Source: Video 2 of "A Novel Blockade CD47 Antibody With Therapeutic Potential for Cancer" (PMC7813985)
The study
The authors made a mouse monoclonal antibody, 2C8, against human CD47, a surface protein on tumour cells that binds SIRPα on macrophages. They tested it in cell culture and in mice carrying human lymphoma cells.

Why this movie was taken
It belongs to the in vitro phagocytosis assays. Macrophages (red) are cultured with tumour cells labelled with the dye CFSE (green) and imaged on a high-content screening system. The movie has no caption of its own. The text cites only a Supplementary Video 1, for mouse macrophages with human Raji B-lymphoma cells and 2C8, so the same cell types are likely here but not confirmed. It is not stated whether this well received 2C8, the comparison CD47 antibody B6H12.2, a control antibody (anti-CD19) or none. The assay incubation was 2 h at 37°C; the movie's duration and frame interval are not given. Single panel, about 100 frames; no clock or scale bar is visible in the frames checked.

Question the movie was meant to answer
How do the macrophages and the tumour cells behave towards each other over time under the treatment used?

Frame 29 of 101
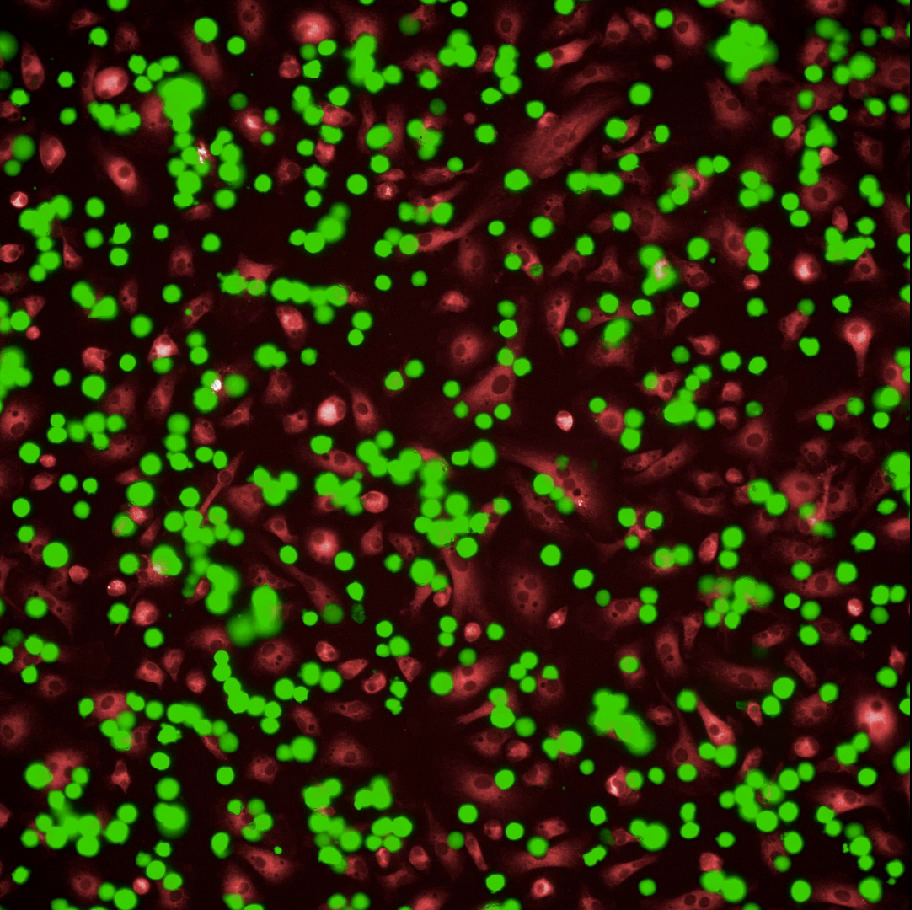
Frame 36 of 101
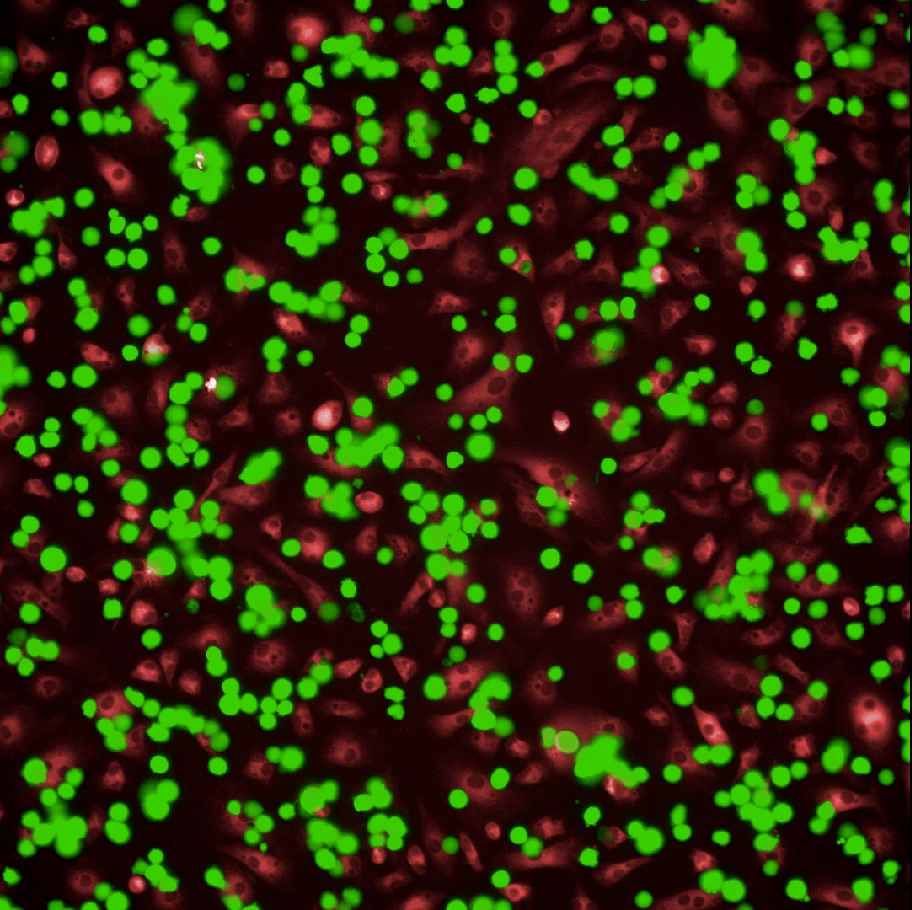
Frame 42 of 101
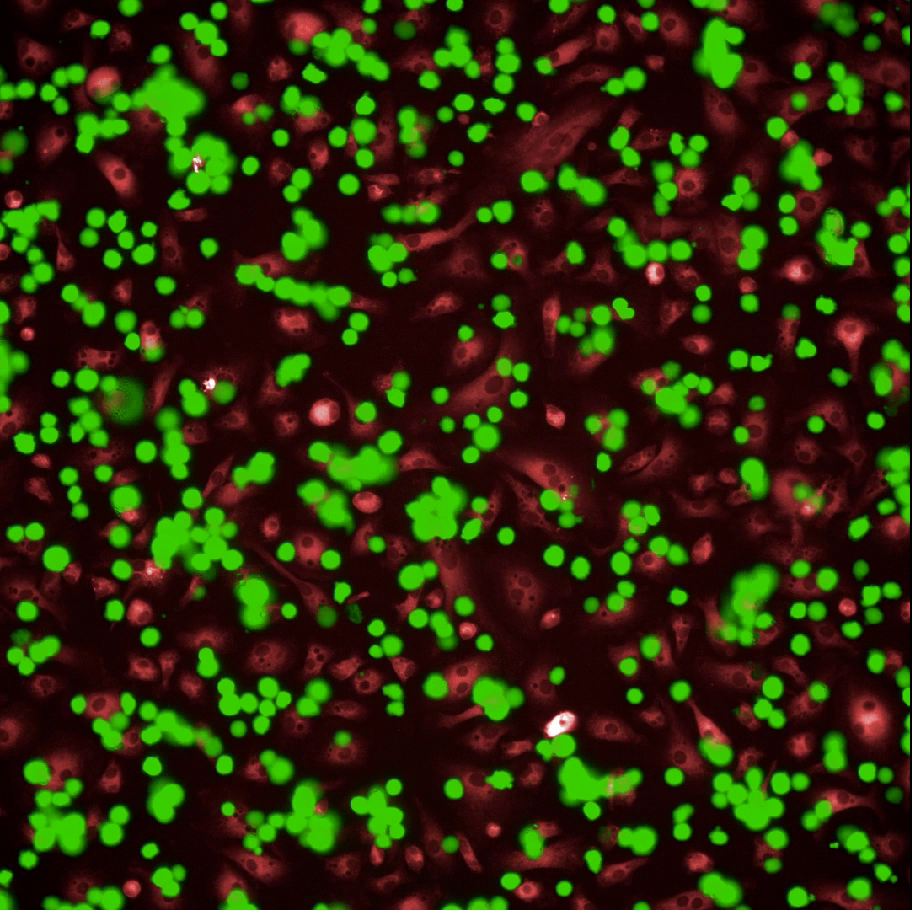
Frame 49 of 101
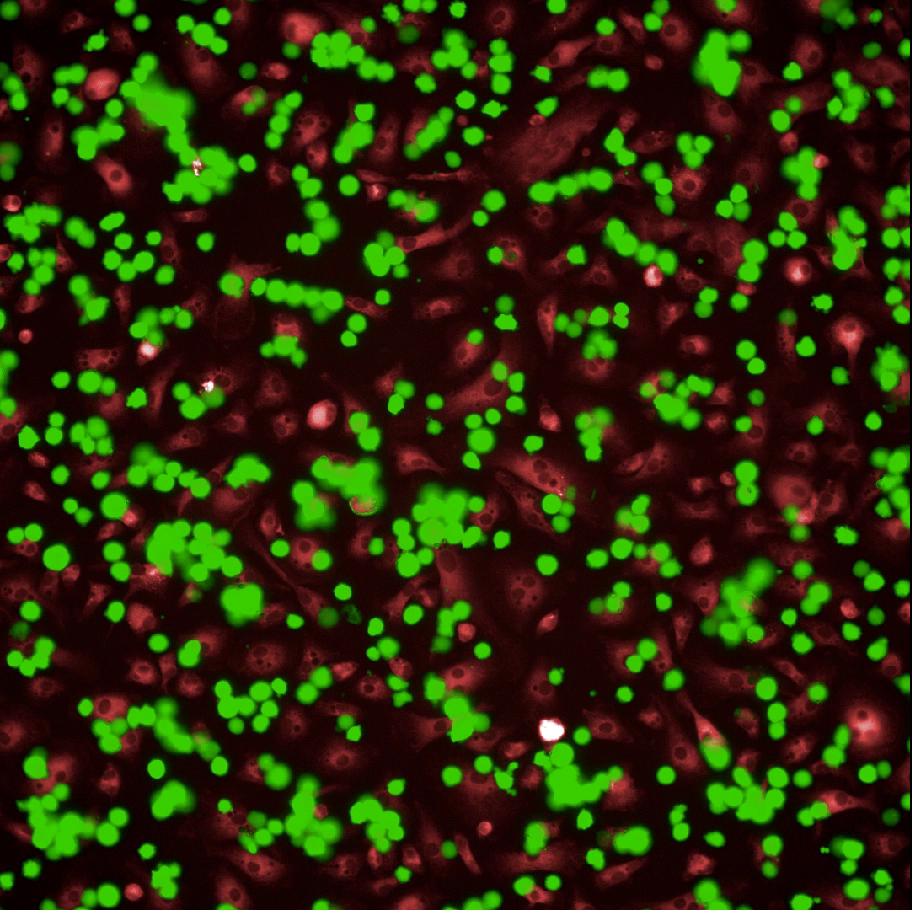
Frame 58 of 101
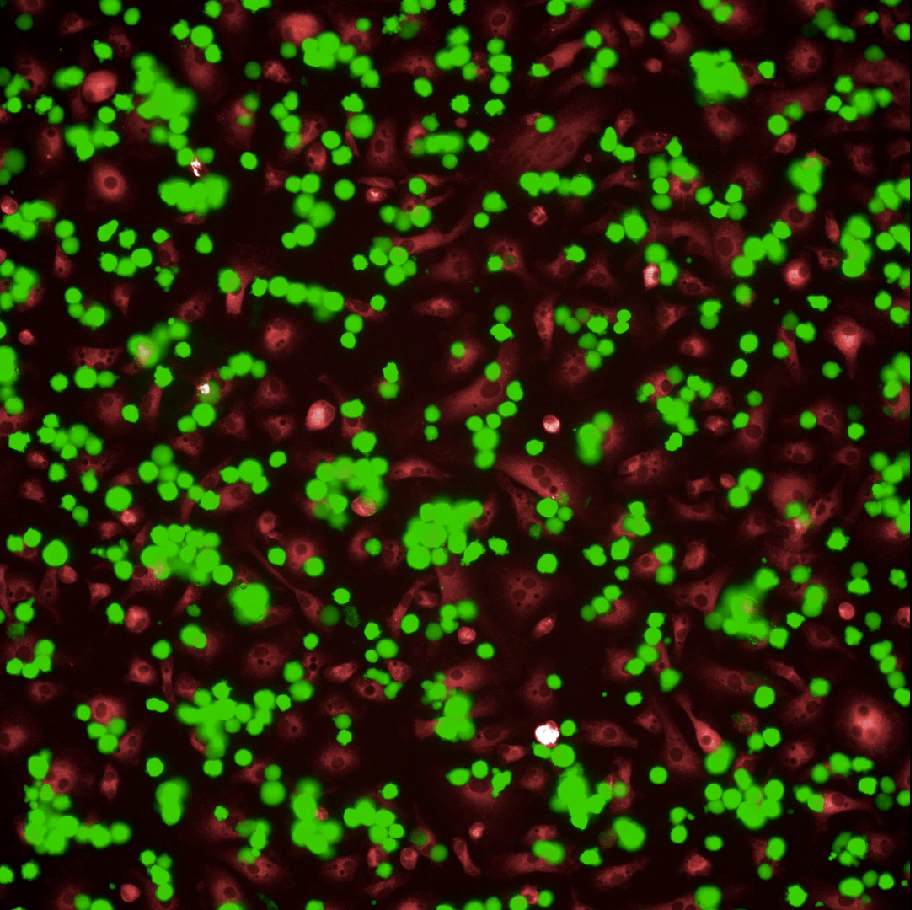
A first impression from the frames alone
Macrophages enclose dim prey and refuse bright tumour cells touching the same body. Seen: three dim CFSE bodies become ringed by macrophage label (about 25-29, 57-72 and 64-90). Bright, round tumour cells touching those same macrophages stay outside, and the number of separate bright cells does not fall. Established: dying cells expose their own eat-me signals, while intact cells present CD47 to SIRPα. Inference: the engulfing machinery is competent in the same cell at the same time, so the choice is made contact by contact from the prey surface. This is an internal control that an end-point uptake count would miss, and such a count would score these dead-cell meals as phagocytosis.

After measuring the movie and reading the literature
Macrophages eat a few faint cells, spare bright ones
In a movie that looks like the no-anti-CD47 control, three macrophages (and probably a fourth) swallow faint, probably dead tumour cells while no bright tumour cell could be shown to be swallowed; in the paper's other movie bright cells are swallowed in large numbers.

What cannot be tested comes first: the movie has no death marker, no depth and no stated treatment. 'Dead', 'untreated' and any role for CD47 are inferences.

The pixel observation holds. All 3 reported meals are real by ring closure over time: upper centre (ringed by frame 36), right edge (by 64-67) and left edge (by 90), each dim before contact. A fourth, less sharp, is probable. The bright-cell count does not fall. The same-macrophage comparison is weaker than stated: it is clear only for the upper cell; in the other three the bright cells lie above, abut marginally or are adjacent.

A detector gives 11 ringed tracks in Video 2 and 185 in Video 1, so it can see engulfment. After broken tracks were joined, 7 of 30 dim and 4 of 325 bright contacts in Video 2 were ringed. By eye the four bright ones are overlays, and the dim ones reduce to 3 clear meals, 1 probable and 2 ambiguous overlays: 4 of 29 against 0 of 325. In Video 1 there is no dim preference (23/113 dim, 159/546 bright), and prey usually dims after enclosure.

The best account is clearance of a few dead cells in a well without effective anti-CD47. The paper cites only Video 1, as 2C8, and plots mouse-IgG uptake near 0.1.

Several results cut against the stronger claim. At least 23 of 30 dim contacts were not eaten, though many are debris or out of focus. The upper macrophage's refused neighbour blebs from about frame 64-67 and is still outside at 101; another bright cell fragments uneaten. Bright is therefore not the same as intact, and looking apoptotic was not enough. That macrophage already held a meal, so satiety is also possible. Refusal need not mean CD47 restraint: 2C8 is a whole IgG1, F(ab')2 anti-CD47 failed to induce uptake of B cells, and non-NOD mouse SIRPa binds human CD47 weakly.

That macrophages clear dead cells and spare live ones is established. The nearest paper opened, PMC5617392, already scored prey viability during anti-CD47 time-lapse. What remains is one clear same-macrophage example and a caution for this well: its 3-4 meals were dim before contact, so an uptake count would include probable corpses. Annexin V with an impermeant dye, z-stacks and Fc-silent antibody would decide it.

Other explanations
1) Refusal from lack of opsonin/Fc engagement rather than CD47 restraint: about 50%, compatible with the best explanation. For: 2C8 is a whole mouse IgG1; F(ab')2 anti-CD47 gave no uptake in PMC5617392; non-NOD mouse SIRPa binds human CD47 about 65 times more weakly than NOD SIRPa. Untested here.
2) Smaller or collapsed bodies are easier to enclose: about 15% as main cause. For: upper and right prey are small. Against: left prey is near full size; Video 1 encloses full-size bright cells. Not tested by matched size.
3) Overlay in depth: about 5% for the three clear meals, about 30% for the fourth, and my reading of the bright ringed tracks. Against, for the clear meals: closed ring persisting for tens of frames. No z-stack.
4) Chance: about 5%. Against: 3-4/29 v 0/325; few events, one well.
5) Macrophages unable to eat: excluded for the 3 clear eaters only.

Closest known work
Nearest: PMC5617392 (opened by passages): time-lapse of macrophages with malignant B cells and anti-CD47, prey scored live/dead by JC-1, mostly eaten alive. Same: B-cell prey, prey state followed through engulfment. Differs: about antibody-induced uptake; in the passages read I saw no control-well corpse meals beside a refused neighbour.
PMC9947010 (opened by passages): apoptotic HeLa cells lose SIRPa recognition; debris may be eaten independently of CD47. Differs: flow-cytometry populations.
PMC4137956 (opened): SIRPa strain affinities; mechanism only.
PMC7612538 (opened): unequal corpse uptake by fly macrophages. PMC13645013 (opened): sorting bacteria from apoptotic material.
PMC6286334, PMC7667622: abstracts only.
Left as new: one clear example of a single macrophage eating a dim body while keeping a bright tumour cell outside; an illustration, not a new principle.

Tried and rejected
First detector mistook pale macrophages for prey: 79 false candidates; corrected by subtracting blue. Bright ringed tracks rejected as overlays. Split tracks joined after review: contrast survived, 7/34 became 7/30 and 3/327 became 4/325. The cut-off matters: at 90, 6 of 341 'bright' contacts are ringed because real dim prey fall in that class. Small-fragment counts as a blebbing index were too few and rise in both movies. My earlier bleb onset (frame 58) was too early: 64-67. Size-matched and per-macrophage contact counts were not done. Nine paper searches found no exact match.

